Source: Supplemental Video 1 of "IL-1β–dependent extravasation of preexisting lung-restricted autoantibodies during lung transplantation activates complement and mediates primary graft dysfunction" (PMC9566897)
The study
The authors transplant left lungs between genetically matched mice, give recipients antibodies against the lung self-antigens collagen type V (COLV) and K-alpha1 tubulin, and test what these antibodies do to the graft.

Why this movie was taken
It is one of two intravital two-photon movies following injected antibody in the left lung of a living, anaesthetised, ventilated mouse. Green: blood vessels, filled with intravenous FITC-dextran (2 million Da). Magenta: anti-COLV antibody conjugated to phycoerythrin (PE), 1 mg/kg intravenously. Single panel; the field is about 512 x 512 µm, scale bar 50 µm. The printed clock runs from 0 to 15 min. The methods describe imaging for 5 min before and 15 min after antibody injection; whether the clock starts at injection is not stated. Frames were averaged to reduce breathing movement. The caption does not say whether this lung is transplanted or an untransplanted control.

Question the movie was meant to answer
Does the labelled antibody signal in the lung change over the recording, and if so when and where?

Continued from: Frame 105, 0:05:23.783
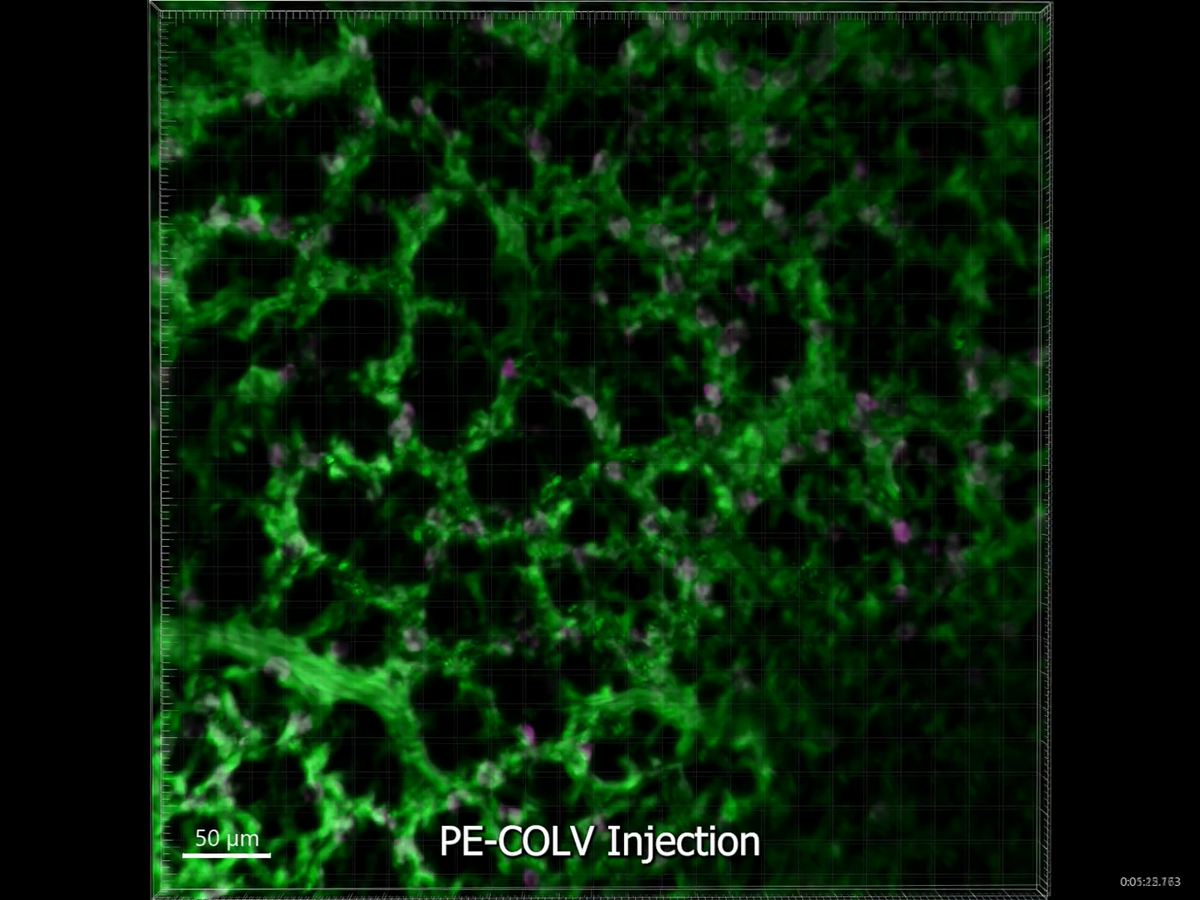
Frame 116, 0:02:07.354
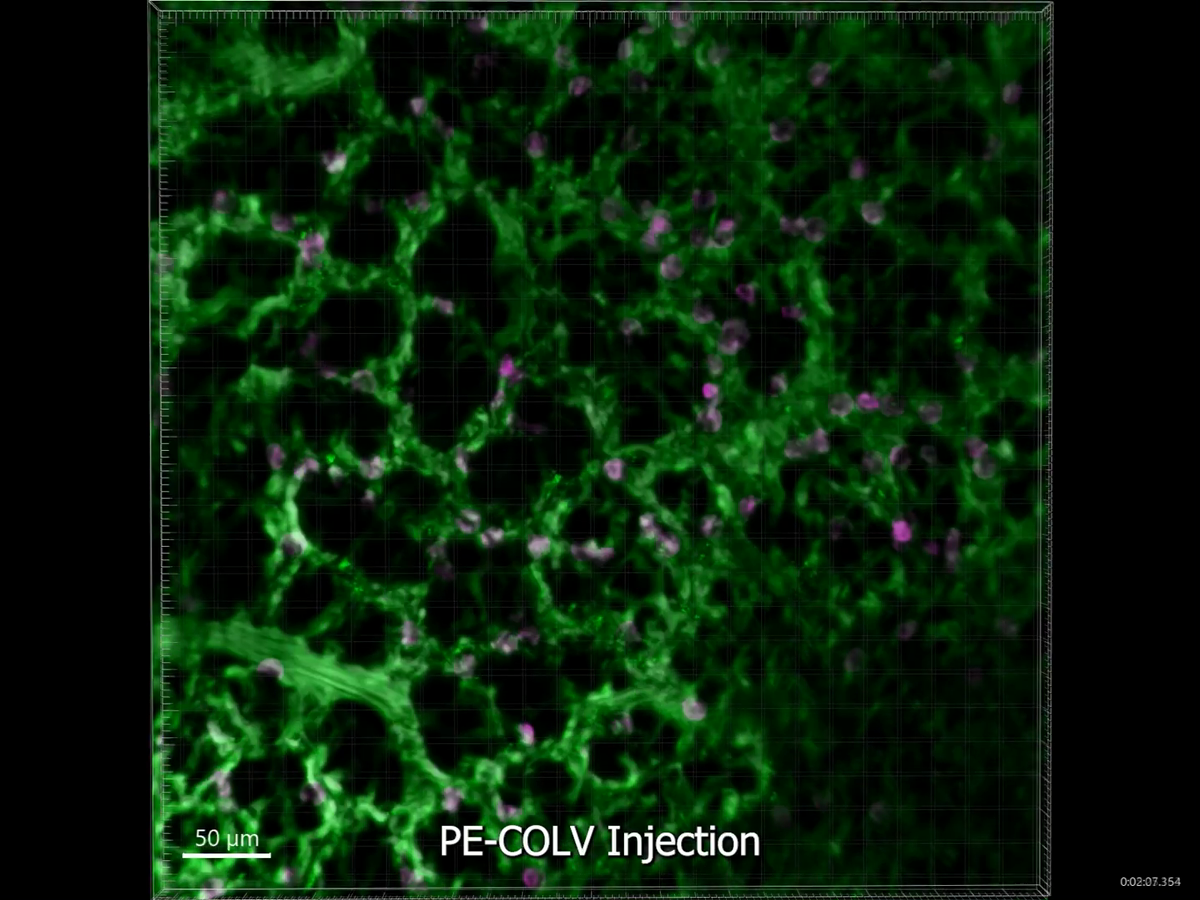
Anti-COLV antibody is being retained on discrete cells in the alveolar walls while free antibody still circulates, within about two minutes of this second recording's own clock. That clock apparently restarted near injection, so the backward jump was a changeover between recordings, though time since injection remains uncertain. It ticks every 9 s, but a new image appears only every 18 to 27 s.

Several PE-positive bodies keep their places from about 1:22 to 2:07, including the brightest septal ones and one at the wide vessel's margin. Passing blood would carry free cells away in seconds, so these are probably arrested leukocytes or resident macrophages, or epithelial cells at alveolar corners. Many show PE rims around dimmer centres, suggesting surface binding or cytoplasm around a nucleus; COLV recognition and Fc-receptor capture both remain possible.

Other bodies appear or vanish together with capillary segments between the images of 1:22, 1:49 and 2:07. A shifting plane is the simplest reading, though with gaps this long, movement of cells cannot be excluded. The wide vessel's lumen carries diffuse, streaked PE much weaker than the cells, as expected of antibody in plasma. The blend is not yet complete, so brightening cannot be read as new binding. Airspaces show no dextran flooding.

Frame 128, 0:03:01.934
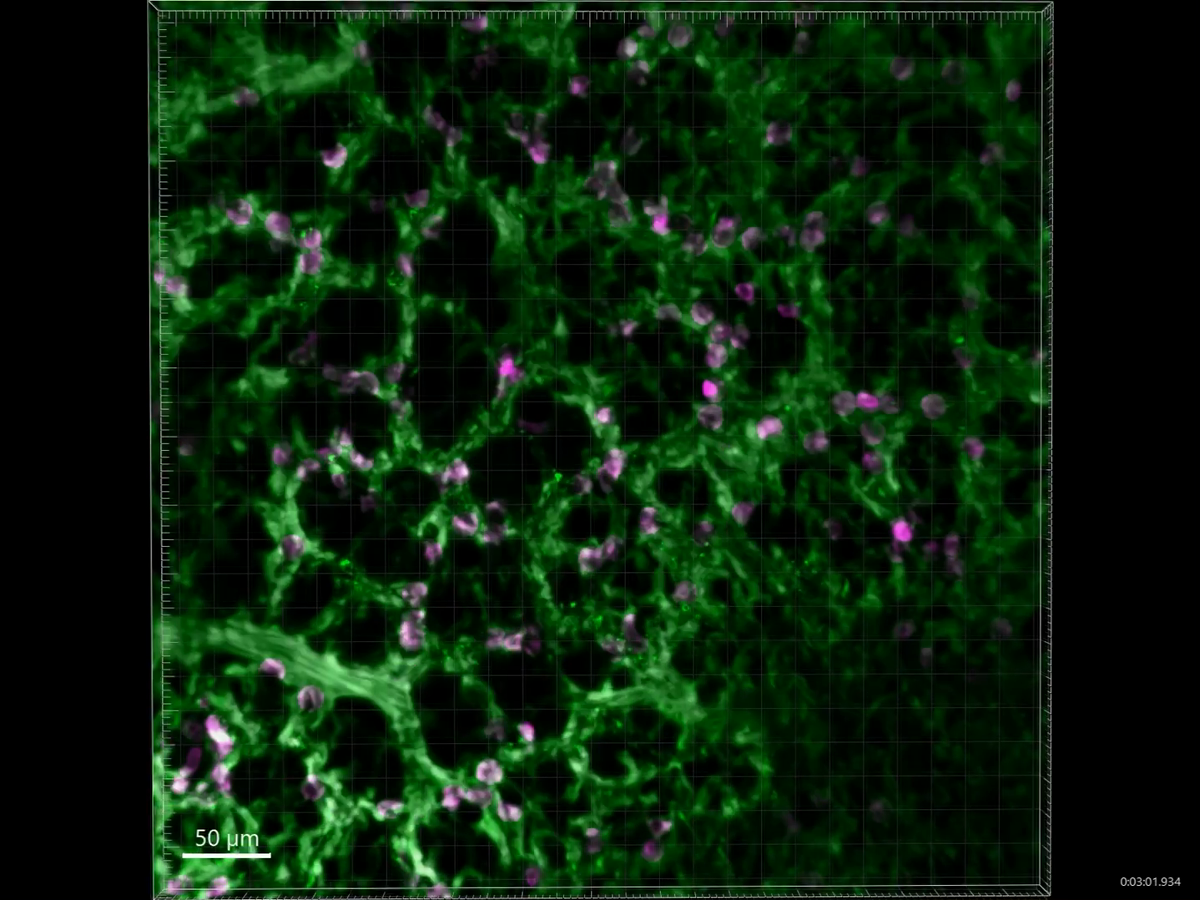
Anti-COLV antibody remains on two apparent populations of wall cells: some stay put while others come and go. Several of the brightest PE-positive cells keep their septal positions from 2:07 to 3:01, so they are probably resident or firmly arrested. The cell at the wide vessel's margin is less certain: it is missing at 2:34 and back at 3:01. Many others change between the images of 2:07, 2:34 and 3:01. A cell at the end of a small perfused vessel is gone by 2:34 although the vessel stays visible, and more PE-positive cells appear beside the wide vessel.

A shifting plane alone now looks too simple: some capillaries do shift, but part of the turnover probably reflects leukocytes pausing in narrow capillaries and moving on. Each image is repeated for 18 to 27 s, so speed cannot be judged.

PE looks brighter overall, but this follows the end of the blend between recordings; once that is allowed for, total PE is about constant and gives no evidence of continued binding. Free antibody is still in plasma, as streaked PE in the wide vessel and a faint haze in septal capillaries. Strong PE marks cell-sized bodies, with no continuous matrix-like sheet, and airspaces show no dextran flooding.

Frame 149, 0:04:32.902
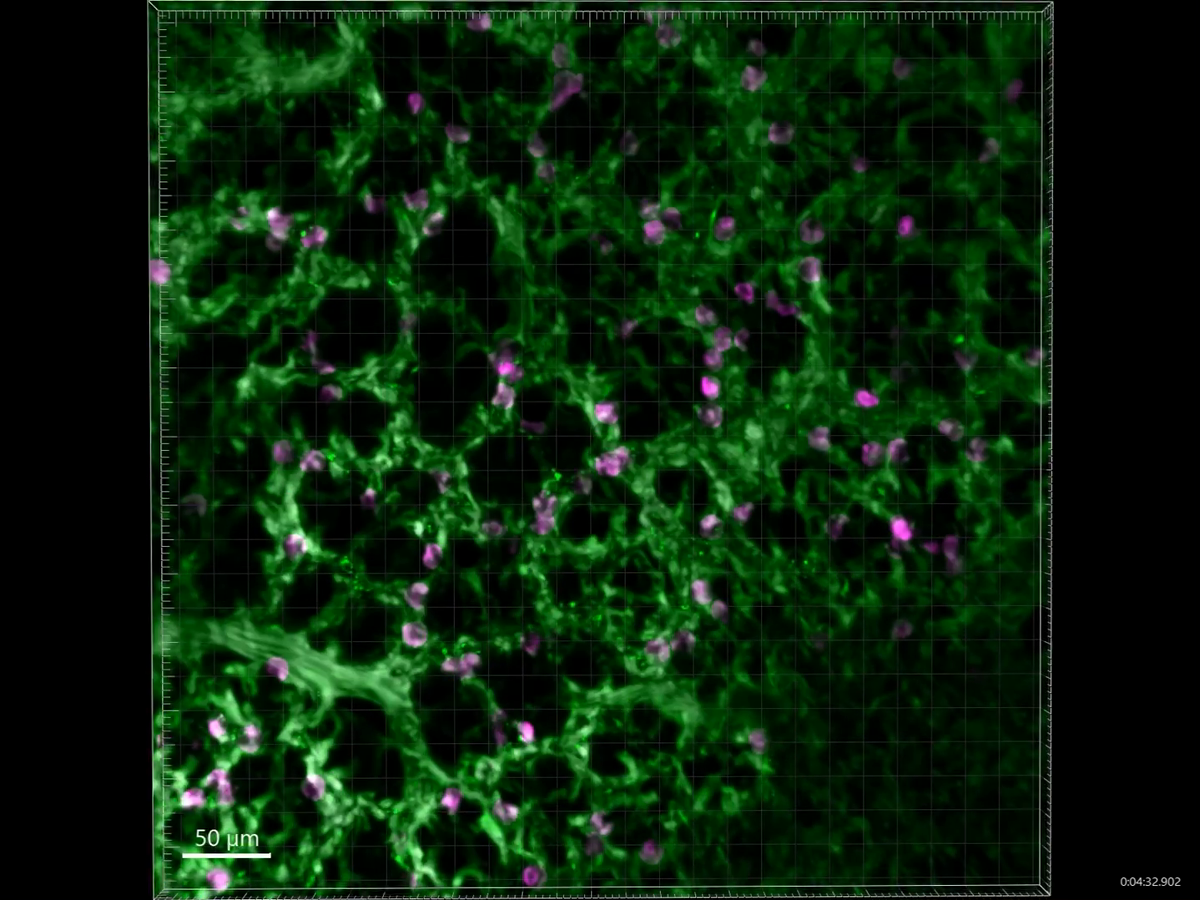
Anti-COLV antibody remains on wall cells, and some of these are now better explained as leukocytes moving through the capillary bed. At the capillary junction just beyond the lower end of the wide vessel, a PE-positive cell present to 3:29 is gone by 3:47, leaving a dextran-filled ring that persists to 4:32. A cell beside the vessel has also gone by 3:29. Because the ring and the labelled cells next to it remain visible, departure fits better than loss of focus, although small septal shifts still contribute elsewhere. In mouse lung, capillaries are narrower than 5 µm, so neutrophils must deform to pass and most take a prolonged time to do so (PMC12126238).

Other PE-positive cells hold their places throughout, including the brightest one, as expected for firmly arrested or resident cells. The cell at the wide vessel's margin shows only as a sliver at 3:29 and is full again from 3:47, probably a change of depth. Paths and speeds cannot be followed across images this far apart.

The number of PE-positive cells shows no clear change over this interval. The wide vessel still carries diffuse PE, so antibody remains in plasma. No matrix-like PE sheet or dextran flooding appears; COLV recognition and Fc-receptor capture remain unresolved.

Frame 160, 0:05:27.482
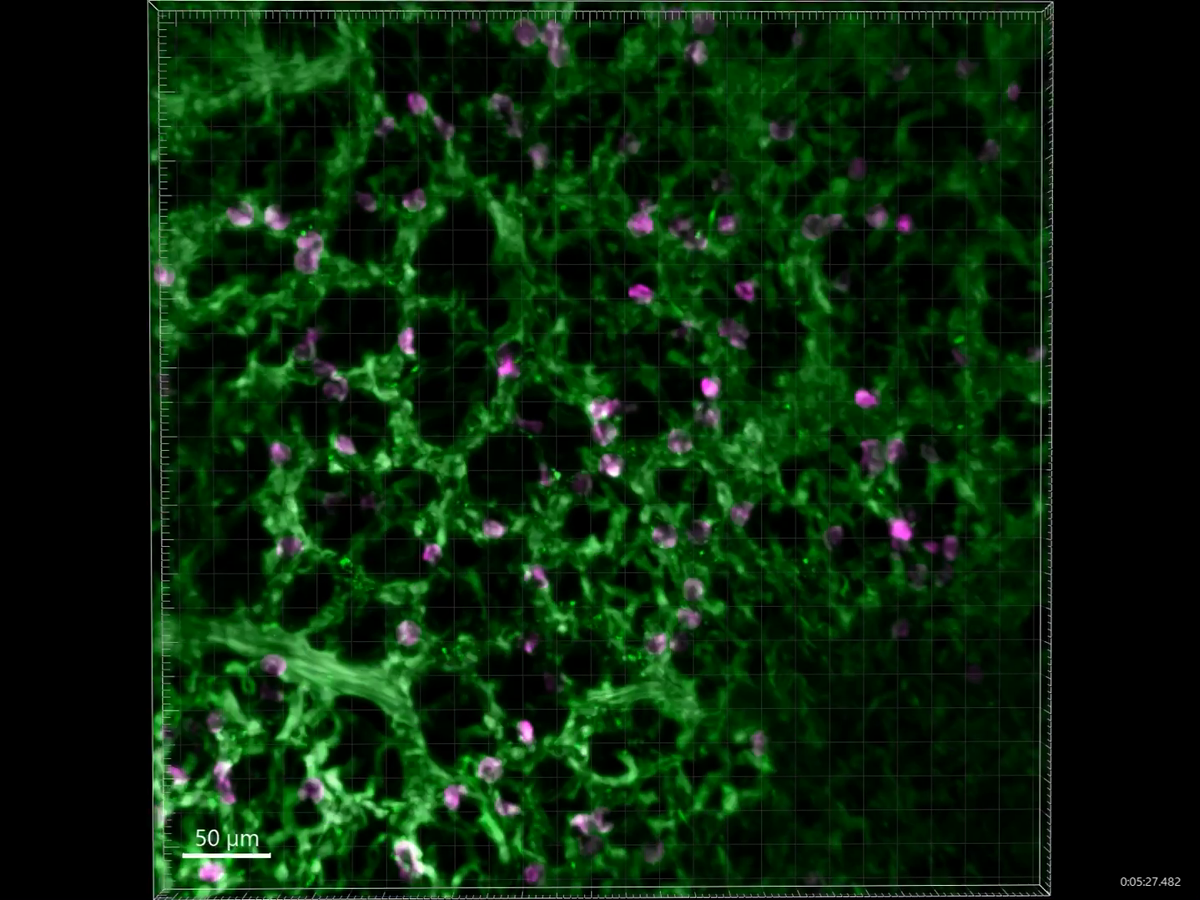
Leukocytes carrying anti-COLV antibody are probably still passing through the capillary bed and pausing at favoured sites. The capillary junction below the wide vessel, left as a dextran-lined ring after its PE-positive cell departed, stays empty to 4:51; by 5:09 a PE-positive cell occupies it and is still there at 5:27. Another appears against the vessel's lower margin by 5:09, roughly 25 µm along from the cell already there, and is largely gone by 5:27. Nearby vessels stay recognisable, so cell arrival and departure fit better than focus alone, although a cell that disappears and returns along the septum above may reflect small depth shifts. Arrivals could be new cells or the same ones recirculating.

Other cells, including the brightest and the longer-standing one at the vessel margin, hold their places, as firmly arrested or resident cells would. PE-positive cells show no sustained increase, so the antibody-bearing population seems to turn over rather than build up. The matrix gains no visible continuous PE label, and the airspaces show no dextran flooding; whether COLV or Fc receptors hold the antibody remains open.

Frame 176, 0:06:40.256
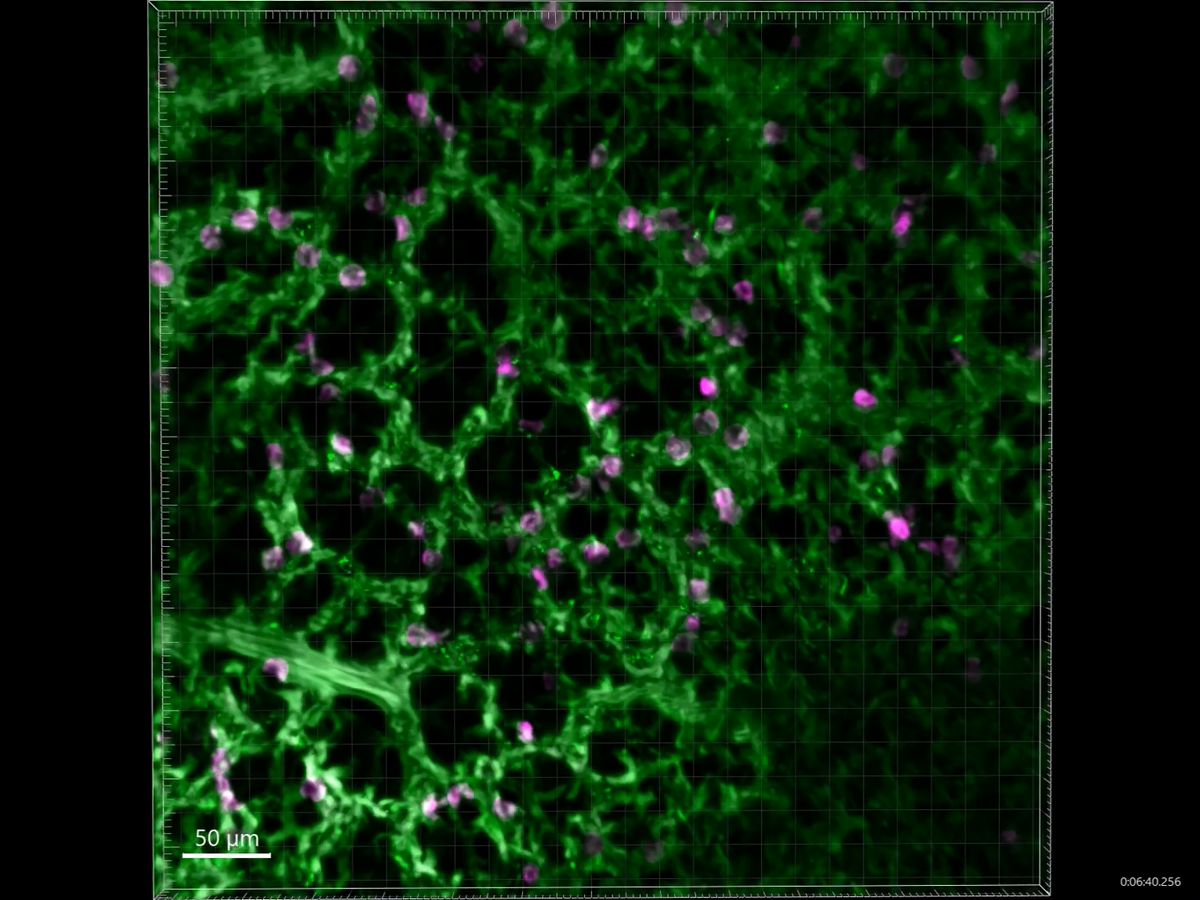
Anti-COLV antibody stays on a mixture of stationary and changing wall cells, fitting leukocyte traffic past a firmly held group. The brightest cell and the one at the wide vessel's margin keep their places throughout. Others change between 5:45 and 6:03, then between 6:12 and 6:22. A large PE-bright cell low in the field leaves by 6:03, while a bright cell or pair appears in a central septum and persists to 6:40. By 6:22 the cell in the capillaries just beyond the wide vessel's lower end has gone.

A rounded cell in the septum above that vessel gains a small neighbour by 6:03; by 6:22 an elongated PE-positive body lies there. A leukocyte may be squeezing or crawling along the capillary, but two overlapping cells could look the same.

The wide vessel narrows and its streaks sharpen with the second step, so a depth shift contributes. PE-positive cells show no clear net build-up, the matrix gains no continuous label, and airspaces show no dextran flooding.

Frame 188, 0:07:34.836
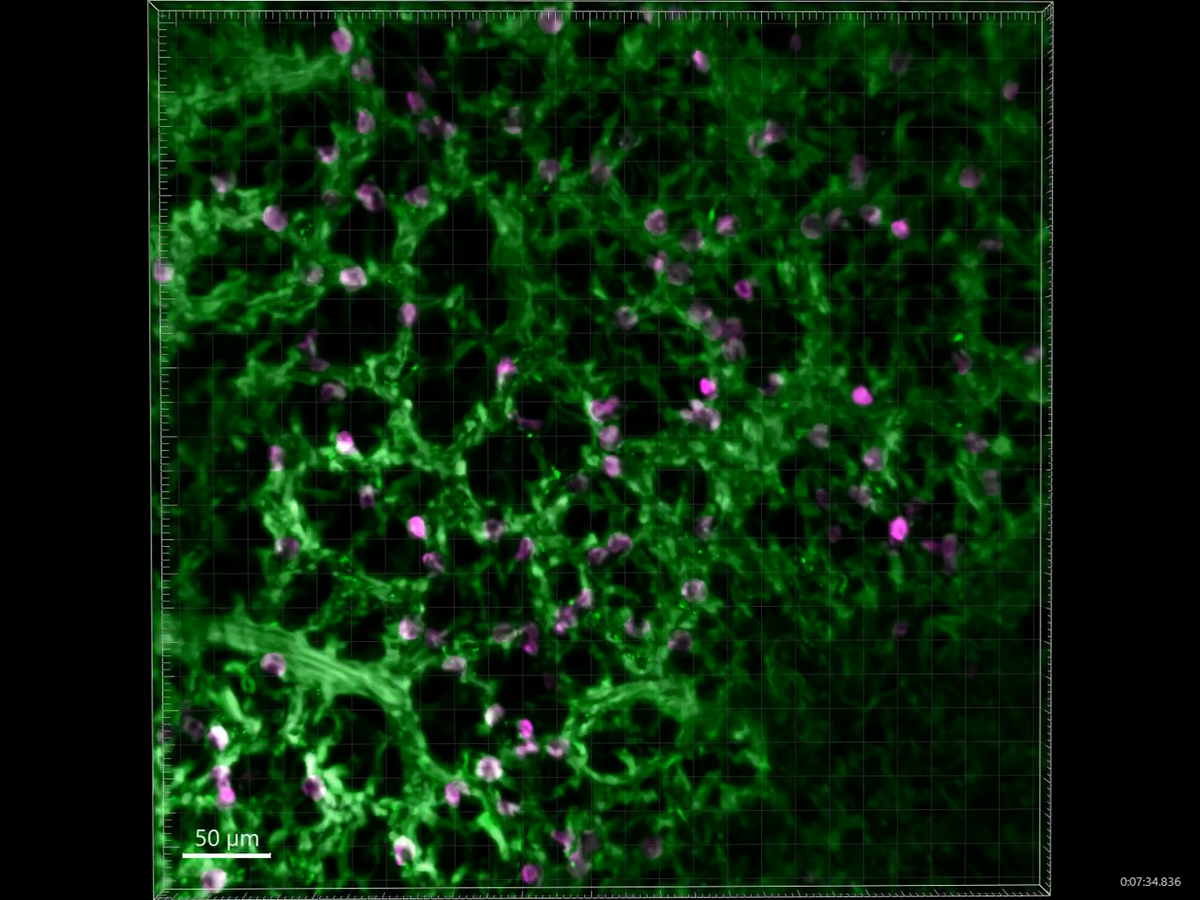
Leukocytes carrying anti-COLV antibody probably keep moving through the alveolar capillaries in short stops, around a group that stays fixed. By 6:49 several PE-positive cells sit end to end in a central septum, as leukocytes queued in a narrow capillary would. They remain lined up to 7:25, and by 7:34 only a separated pair is left. In the septum above the wide vessel, a cell brightens sharply by 7:07 and persists, dimmer, to 7:34; arrival or better focus could explain it.

The elongated body near that vessel's lower end shows a rounded part with a tail at 7:07 and resolves into two bodies by 7:34, so two adjoining cells now look likelier than one squeezing cell.

By 7:34 new PE-positive cells appear in capillaries beyond the vessel's lower end, but septa shift too, so depth contributes. The brightest cell and the one at the vessel margin stay put. I see no clear matrix-like PE label or dextran flooding.

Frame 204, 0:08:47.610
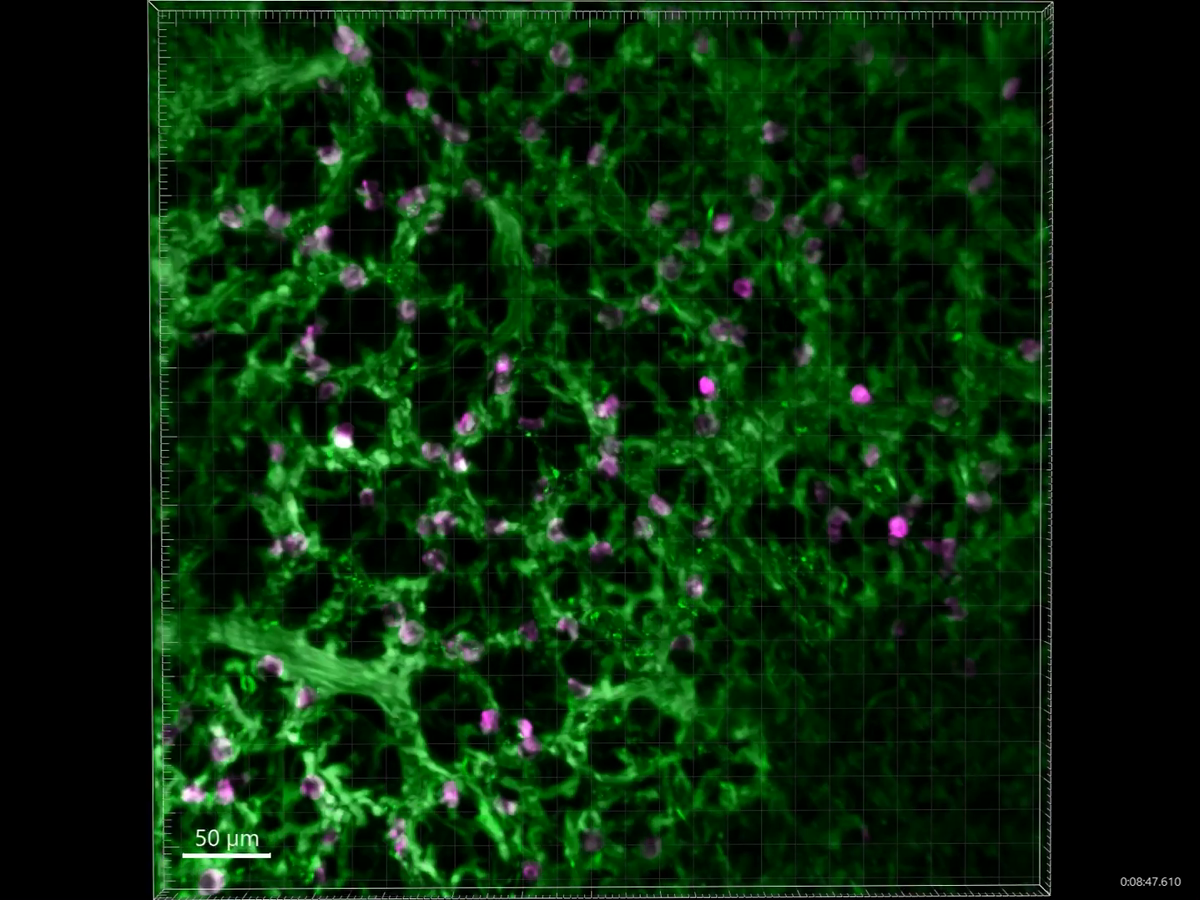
Leukocyte traffic probably continues in the capillaries, but some apparent comings and goings now look more like a change of depth. The antibody-bearing cell at the wide vessel's margin is missing from the image shown at 8:11 and 8:20 and back in place by 8:29, the same kind of brief absence it showed early in this recording. A cell in the capillaries beyond the vessel's lower end does the same, then is gone again at 8:47, so single disappearances are weak evidence of departure.

Real rearrangement remains likely in the septum above the vessel. A bright cell there to 7:53 is replaced by 8:11 with a chain of touching PE-positive bodies, which separates into distinct cells by 8:29. Leukocytes queuing and dispersing in a narrow capillary would fit.

The brightest cell and two other intense ones hold their places, so they are probably resident or arrested. Free antibody is becoming scarcer in plasma: diffuse PE in the wide vessel has started to fall relative to dextran, from about 0.39 at 7:34 to 0.31. I see no clear net build-up, matrix-like PE label or dextran flooding; COLV recognition and Fc-receptor capture remain unresolved.

